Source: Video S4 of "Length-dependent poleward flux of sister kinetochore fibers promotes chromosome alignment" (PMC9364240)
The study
The authors combine a mathematical model with speckle microscopy in human cells to ask how the poleward movement (flux) of spindle microtubules relates to where chromosomes sit in metaphase. They deplete spindle proteins by siRNA, singly or together.

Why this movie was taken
It shows live RPE1 cells (non-cancer human epithelial line) under four siRNA treatments: Kif18A (top left), Kif18A+Kif4A (top right), Kif18A+PRC1 (bottom left), Kif18A+Kif4A+PRC1 (bottom right). Kif18A and Kif4A are kinesins; PRC1 is a non-motor microtubule crosslinker. Red: CENP-A-GFP, marking kinetochores, and centrin1-GFP, marking centrioles at the spindle poles. Gray: SiR-tubulin at 1 nM, so low that microtubules appear as separate speckles, each a few dye molecules. One confocal focal plane per cell; the methods give intervals of 5 or 10 s. The printed clock runs from 0 to 320 s. Scale bar 2 µm. No untreated cell is shown.

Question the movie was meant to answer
In each treatment, where do sister kinetochore pairs lie relative to the spindle equator, and how do the tubulin speckles move relative to the poles?

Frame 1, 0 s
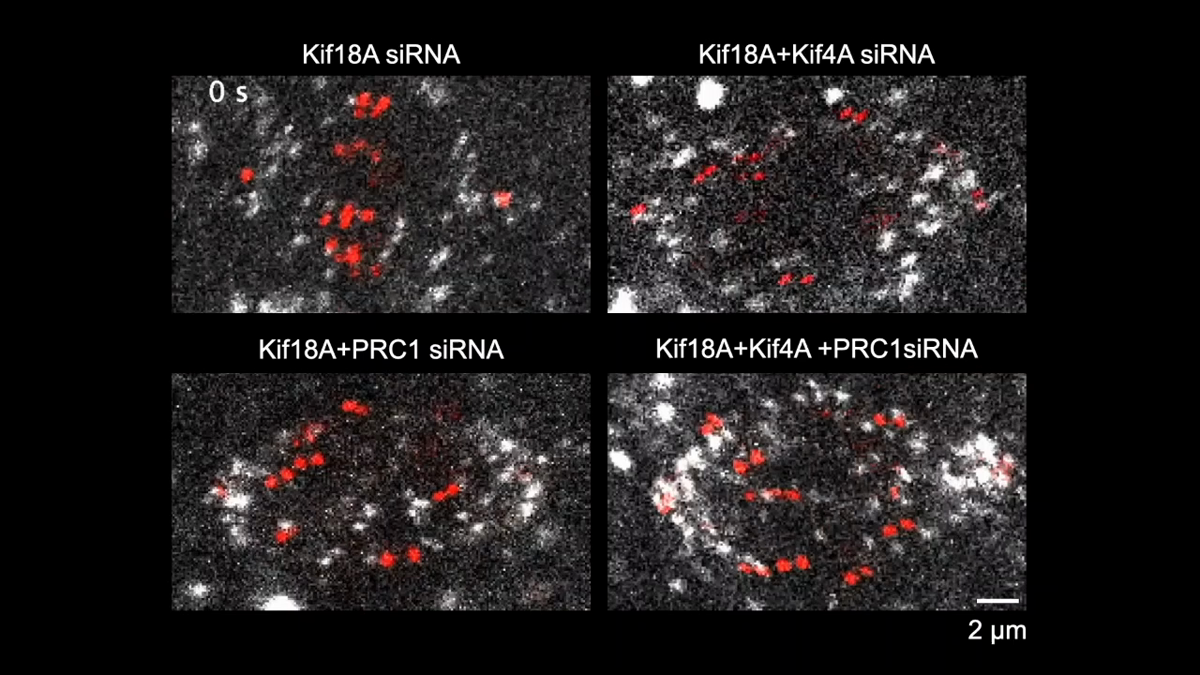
These are four metaphase spindles, each trying to hold its chromosomes midway between two poles. Kinetochore fibres link each CENP-A-marked sister kinetochore to a centrin-marked pole, while PRC1-crosslinked antiparallel bridging fibres run beneath sister pairs. In human spindles, motors slide these overlaps apart, and tubulin fluxes poleward as subunits are added at plus ends and lost near the poles. Kif18A is known to accumulate at kinetochore-fibre plus ends and damp chromosome oscillations; Kif4A, partly recruited by PRC1, limits overlap length and contributes to flux. The experiment asks whether flux itself helps centre chromosomes, by removing overlap proteins on top of Kif18A.

With Kif18A depleted alone, this cell still gathers its kinetochores into a loose band near the equator. In all three combined depletions, sister pairs scatter along the spindle, some well toward one pole. Many of these pairs lie roughly along the pole-to-pole axis, so they are probably bioriented but off-centre rather than unattached, though the fibres themselves are not resolved. The focal plane samples only some chromosomes, and there is one cell per treatment. The sparse tubulin speckles mark bits of microtubule lattice; their motion, and hence flux, cannot be read from one frame.

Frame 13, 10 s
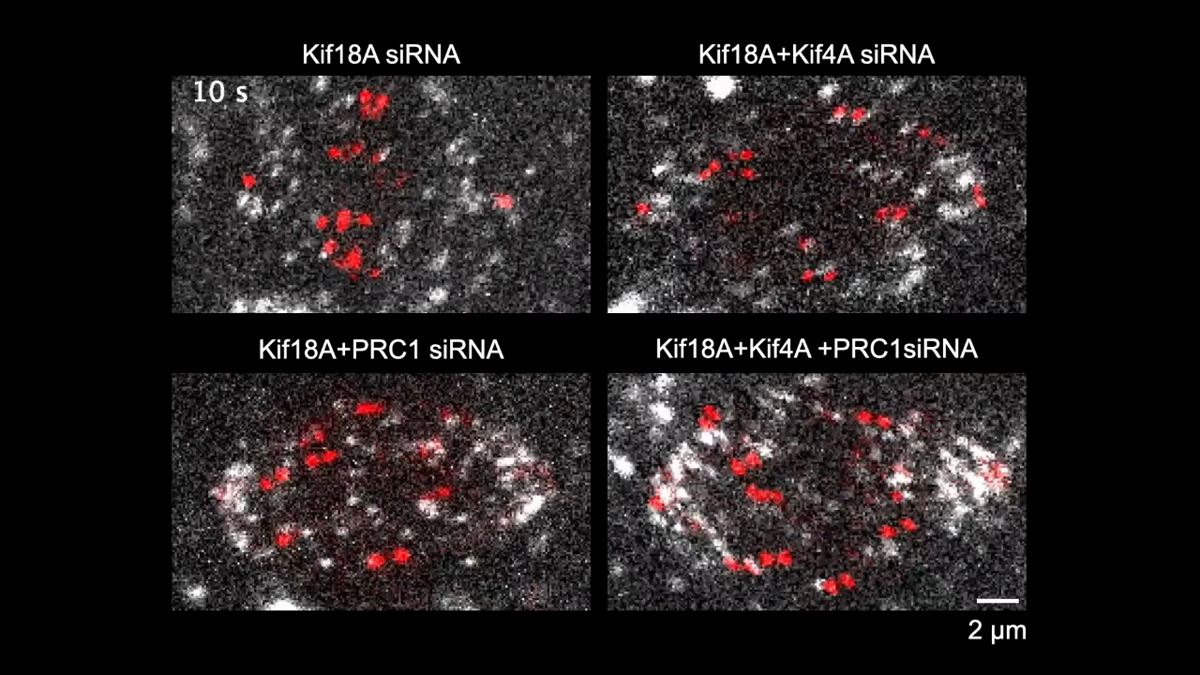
In the combined depletions, sister kinetochores are moving along their fibres in both directions. For a pair to shift, one fibre must shorten at its kinetochore end while its sister grows. After Kif18A+PRC1 depletion, several pairs shift about 0.5 µm toward the equator, and a left-side row of four kinetochores resolves into two separating pairs. With Kif18A+Kif4A depleted, the lowest pair slides about 1 µm across the midline. In the triple depletion, both poles move about 0.5 µm to the left, so much of the apparent motion there belongs to the whole spindle; measured from its poles, pairs shift by about 0.5 µm or less in mixed directions, the lowest coming in and one right-hand pair going out. Pairs in the Kif18A-only cell barely move.

Pairs moving independently within one spindle suggest that fibre dynamics persist and that the weakened element is centring, probably alongside the loss of Kif18A's damping. Tubulin speckles line up along fibres near the poles, especially in the triple depletion, but flux at typical human rates would carry them only a few tenths of a micrometre, too little to judge here.

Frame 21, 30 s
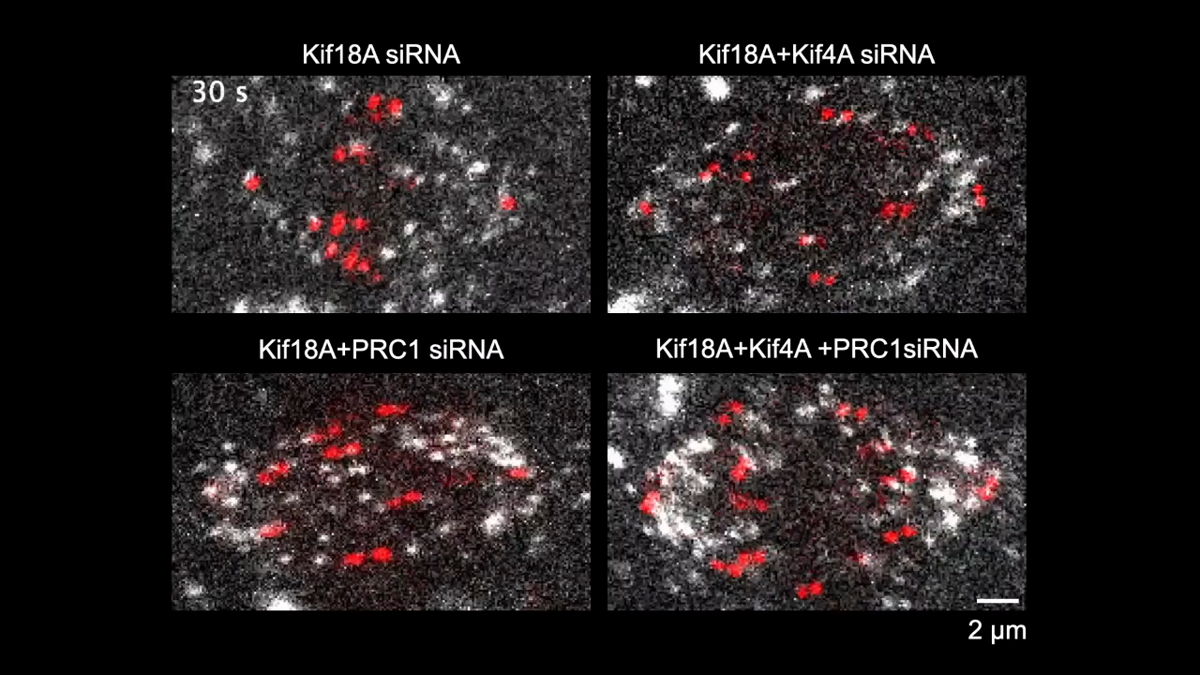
Depleting PRC1 along with Kif18A leaves sister pairs making long, directed runs. The inner right-hand pair has travelled about 1.7 µm toward the equator at a steady pace, near 5 µm/min. Flux reported in human spindles is usually 0.5-2 µm/min, so this run probably needs rapid shrinkage of the leading fibre and growth of the trailing one at the kinetochores. The outermost pairs on the two sides of this spindle run in opposite directions, the upper from the midline to about 1 µm beyond it and the lower about 1 µm inward up to it, while a pair near the left pole slips farther poleward; the poles do not move to match, so rotation or drift cannot explain it.

The triple-depleted cell behaves similarly: some pairs move inward, one crosses the midline, and two on the left move poleward. Movements after Kif18A+Kif4A depletion are smaller. Its lowest pair draws together from about 1.1 to 0.7 µm, suggesting lower tension, though tilting out of plane could mimic this. The Kif18A-only band holds together.

Speckles near the poles rearrange too much between frames to track reliably.

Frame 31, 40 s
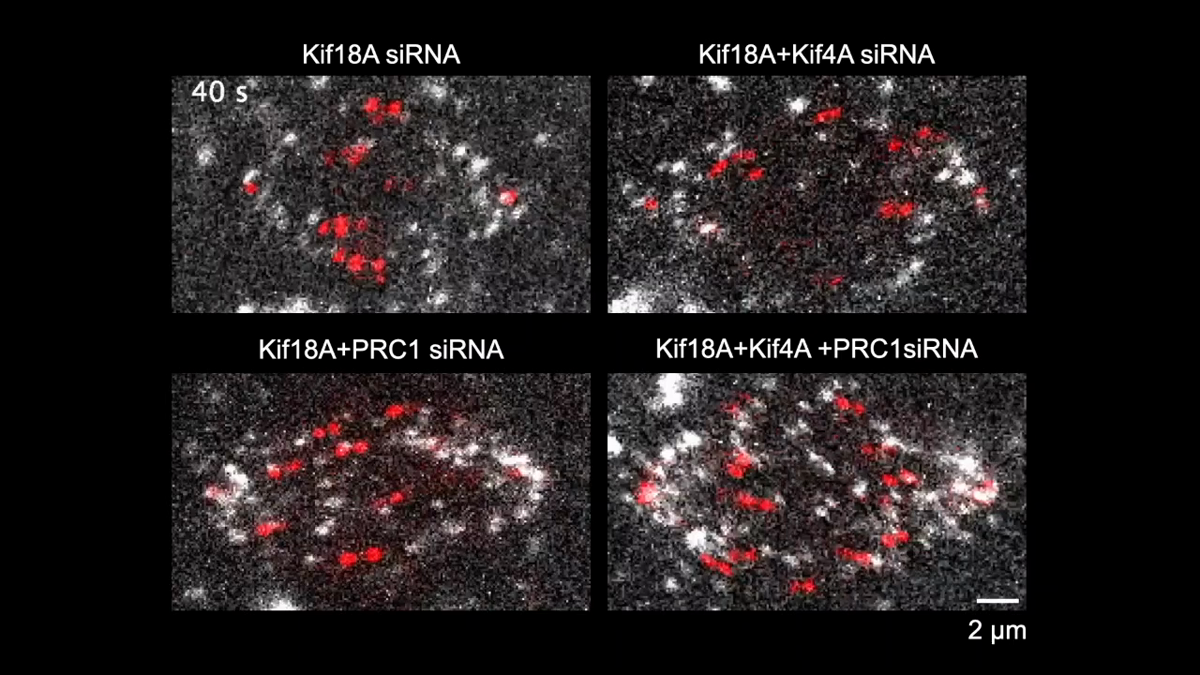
Depleting PRC1 along with Kif18A lets a fibre keep driving its sister pair in one direction. The inner right-hand pair advances another 0.6 µm or so, near 4 µm/min, so its run has lasted about 40 s. Two upper-left pairs also shift about 0.5 µm inward while a lower-left neighbour hardly moves, again pointing to local plus-end dynamics rather than whole-spindle drift.

In the triple-depleted cell, most in-plane pairs remain in two groups, each about 3 µm from the equator. Shifts are small and mixed, so nothing is gathering them into a plate here.

After Kif18A+Kif4A depletion, sisters of the right-hand pair close up and separate again within about 20 s, through elastic centromere breathing or tilt. The lowest pair dims as it leaves focus, so its earlier narrowing was more likely tilt than lost tension. The Kif18A-only band stays compact.

Speckles still cannot be matched between frames, so flux remains unmeasured.

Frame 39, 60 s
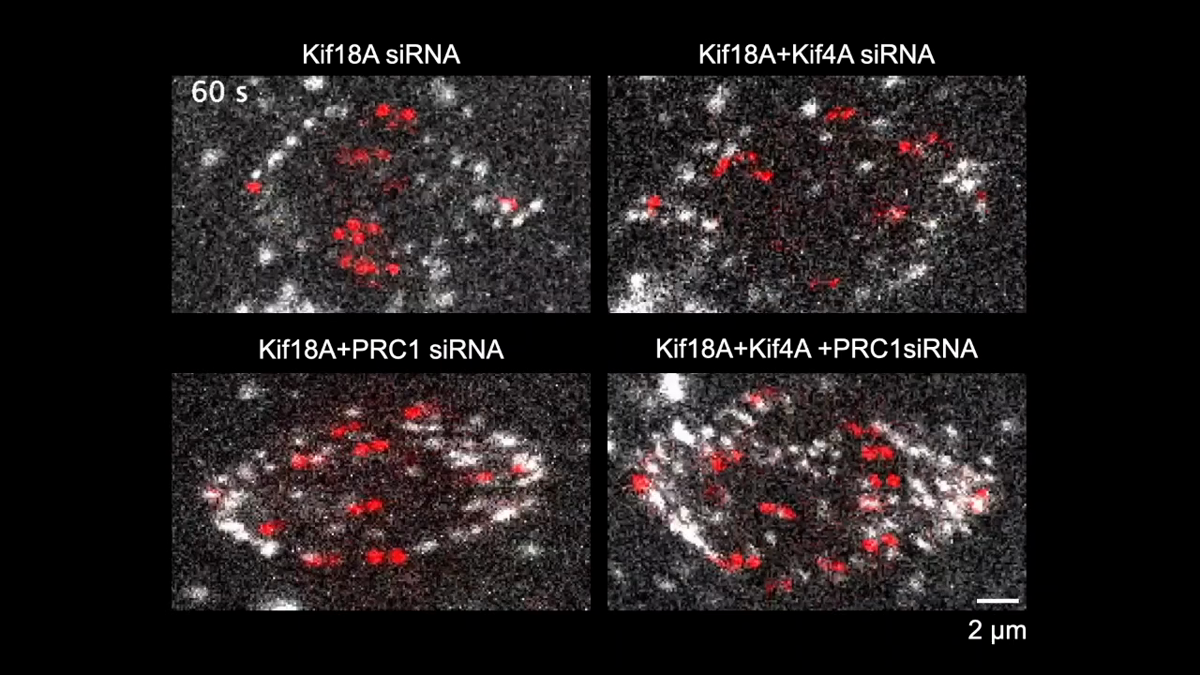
In the cell lacking Kif18A and PRC1, sister pairs now run through the equator without stopping there, so motility persists while position-dependent braking seems weak. The inner right-hand pair moves another 1.2 µm or so (about 3.5 µm/min) and crosses the midline. Five other pairs move 1-1.2 µm the opposite way: some approach the equator, the uppermost moves farther beyond it, and the lowest reverses its earlier run and recrosses the midline, so fibres can still switch direction. The poles and lower-left pair hardly move, which rules out drift. In other cells, Kif18A promotes reversals as kinetochores move away from centre; its loss probably contributes here too.

In the triple-depleted cell, an inner left pair and a lower-right pair each move about 1 µm inward, while the lowest moves farther off-centre. Several right-hand pairs remain stacked about 3 µm from the equator. A bowed file of speckles leads from the left pole toward the lower-left kinetochores, consistent with an attached fibre.

After Kif18A+Kif4A depletion, shifts stay near 0.5 µm; the lowest pair spans about 1 µm again, supporting tilt over lost tension. The Kif18A-only band persists.

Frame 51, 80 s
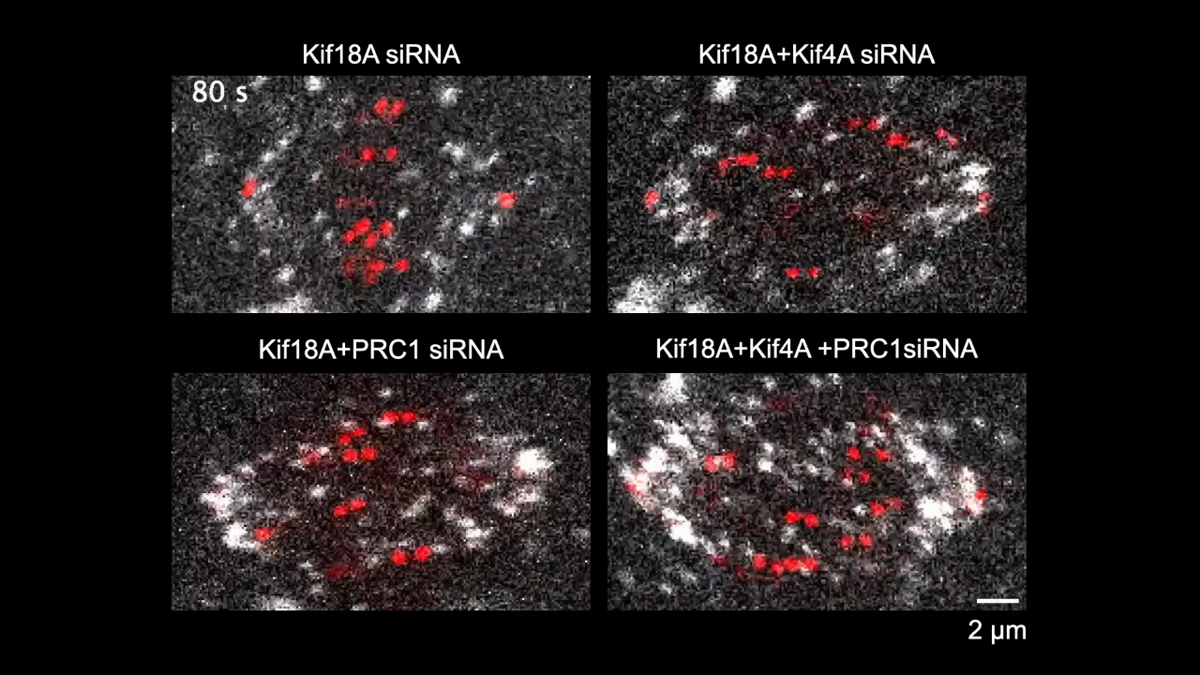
Several sister pairs in the triple-depleted cell are now being carried inward, so their fibres can still move chromosomes toward the equator without Kif18A, Kif4A and PRC1. The inner left pair advances about 1.2 µm (3.5 µm/min) almost to the midline. Along the lower edge, two pairs converge from opposite sides, moving about 1.4 µm each and forming a row of four kinetochores. Two right-hand pairs move in by about 1 µm, while others stay displaced. My 40 s remark that nothing was gathering these chromosomes was too strong; this could still be a transient phase of large, poorly restrained oscillations.

After Kif18A+PRC1 depletion, the uppermost pair turns back by 0.7 µm, so reversal is not abolished. The inner pair continues 0.7 µm past the midline, more slowly, and the lowest pair runs 1.2 µm outward.

After Kif18A+Kif4A depletion, the lowest pair recrosses the midline with little change in spacing. The Kif18A-only band persists, and speckle flux remains unmeasurable.

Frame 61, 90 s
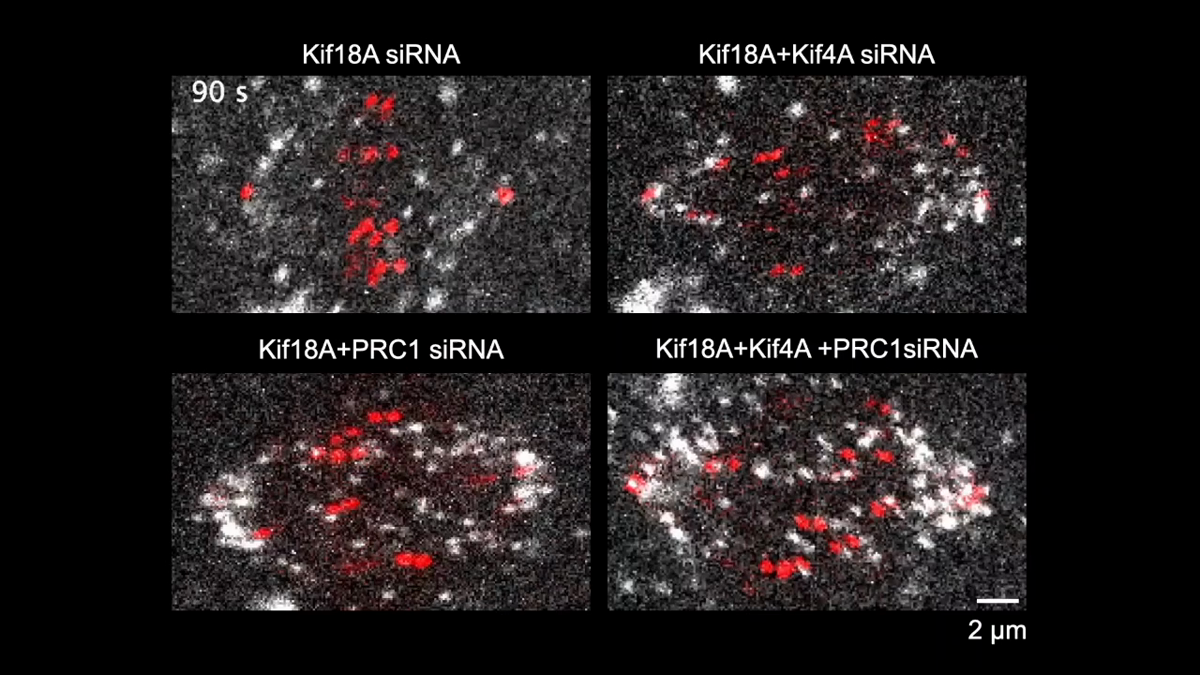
Without Kif18A and Kif4A, sister pairs now make sustained moves of their own, so my impression that this treatment gives only small shifts needs correcting. An upper-left pair runs about 1 µm toward the equator over roughly 20 s (near 3 µm/min), separating from a kinetochore that stays behind. The lowest pair moves about 0.75 µm off-centre at an unchanged 1 µm spacing, as expected if one fibre shortens while its sister grows. Two upper-right pairs become stacked, though their identities are uncertain.

In the triple-depleted cell, inward movement continues: the inner left pair reaches the midline, a lower-right pair advances about 0.5 µm, and the lower row compacts. Other pairs stay well off-centre, so congression remains selective.

After Kif18A+PRC1 depletion, the uppermost pair extends its reversal by 0.75 µm and several neighbours shift the same way, while the lowest pair does not; its sisters draw closer, through relaxation or tilt. The Kif18A-only band persists. Speckle flux remains unresolved.

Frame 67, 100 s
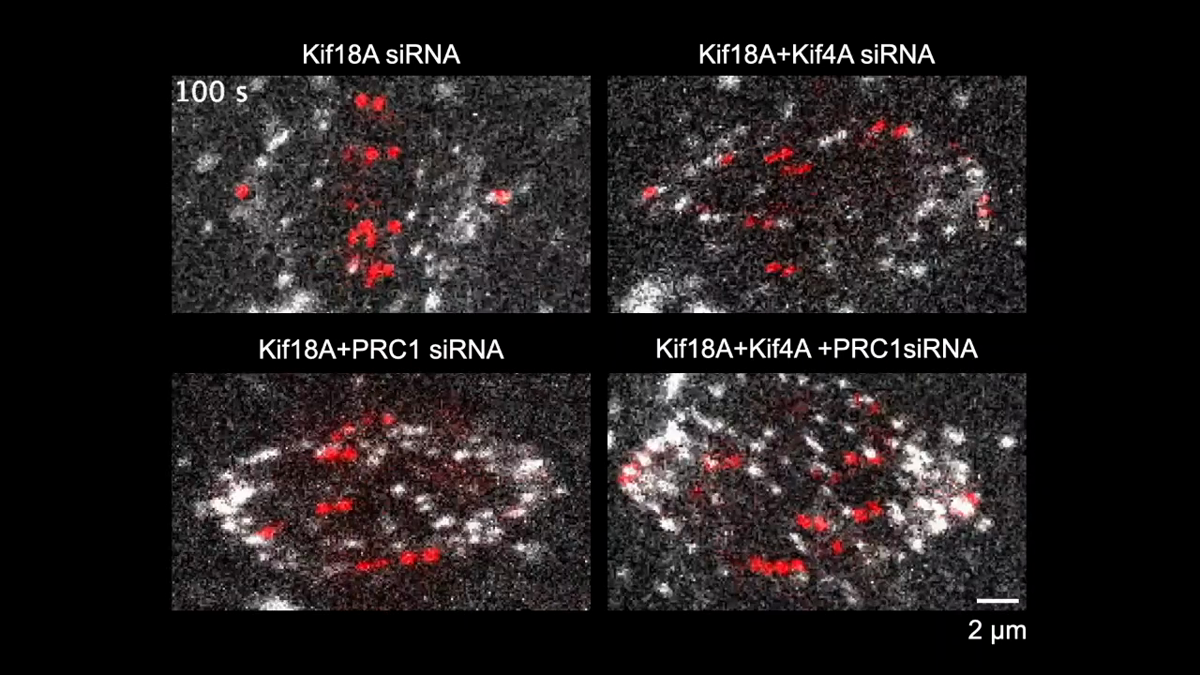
The inward drive in the triple-depleted cell has slowed and become uneven. Both its poles shift about 0.4 µm to the left, carrying the kinetochores along; measured from those poles, the inner left pair passes the midline by about 0.4 µm, the pair nearer the left pole and three right-hand pairs each come in by 0.3-0.5 µm, and the lower row keeps its place. Congression therefore continues at a low pace that leaves several pairs displaced.

After Kif18A+PRC1 depletion, the lowest pair re-stretches from about 0.9 to 1.1 µm as its leading sister steps outward by about 0.5 µm. This fits renewed pull on an elastic centromere, although tilt remains possible. The inner pair also moves about 0.5 µm farther past the midline.

After Kif18A+Kif4A depletion, the upper-left pair continues inward at about its previous pace, near 3 µm/min. A file of speckles leads toward the upper-right pair, probably marking a fibre.

In the Kif18A-only cell, the top and bottom pairs shift by up to 0.5 µm, partly with the spindle, while their neighbours hold still and the band persists. Single speckles cannot be followed across this interval.

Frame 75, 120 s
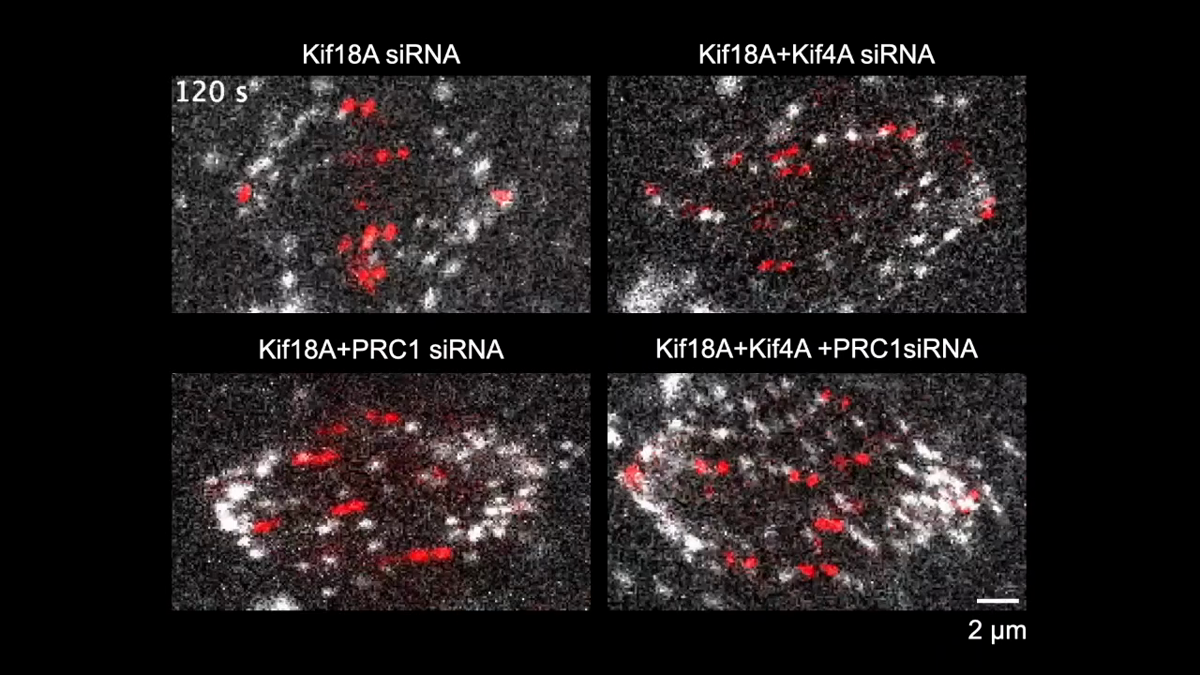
Without Kif18A, Kif4A and PRC1, sister pairs gathered near the equator are not held there. The lower row of four kinetochores splits: the left pair moves about 1 µm poleward, mostly within 10 s, while the right pair crosses the midline more gradually, covering about 1.3 µm. Meanwhile the uppermost pair moves about 1.4 µm inward and an inner right pair about 1 µm, with the poles nearly still. Fibre length changes probably remain active but poorly coupled to position.

After Kif18A+PRC1 depletion, neighbours exchange direction: an upper pair moves about 1 µm off-centre as the pair below it, probably the one that overshot, returns 0.7 µm.

Kif18A+Kif4A pairs move less than 0.5 µm. In the Kif18A-only cell, the top two pairs shift oppositely by about 0.5 µm, so its band contains small independent movements. Speckles outline fibres near the poles, but flux remains unmeasured.

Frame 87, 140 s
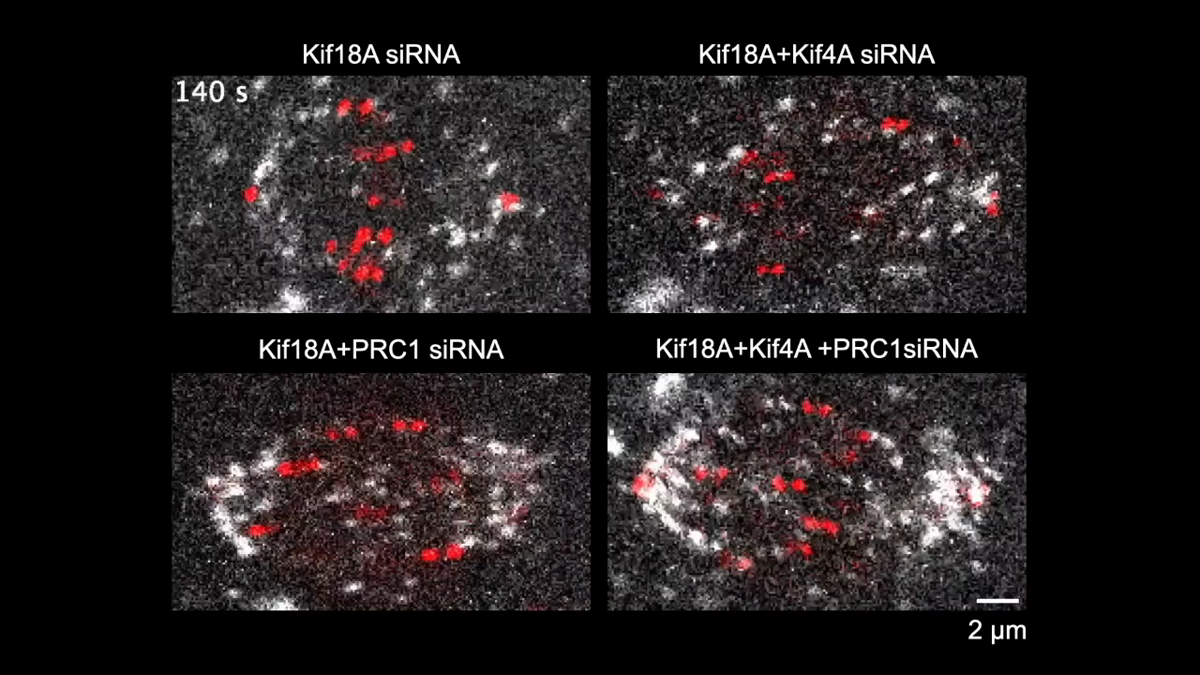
The cell lacking Kif18A and PRC1 again fails to hold a sister pair at its equator. The uppermost pair leaves the midline and moves about 1.3 µm to the right over two steps (near 4 µm/min), while a left-hand pair slips 0.7 µm poleward and the lowest pair creeps 0.5 µm outward. These opposed movements, with little pole displacement, still point to sustained fibre growth and shrinkage with weak positional restraint.

In the triple-depleted cell, the uppermost pair continues inward by about 0.9 µm, but the central pair slides 0.7 µm off the midline. A curved file of speckles runs from an upper-right kinetochore toward its pole, probably a kinetochore fibre. The lower pairs dim, probably leaving focus.

After Kif18A+Kif4A depletion, an upper-left pair moves about 0.7 µm off-centre; two other pairs narrow to about 0.6-0.7 µm, through relaxation or tilt. The Kif18A-only band persists, although one lower kinetochore moves 0.6 µm outward. Speckle flux remains unmeasured.

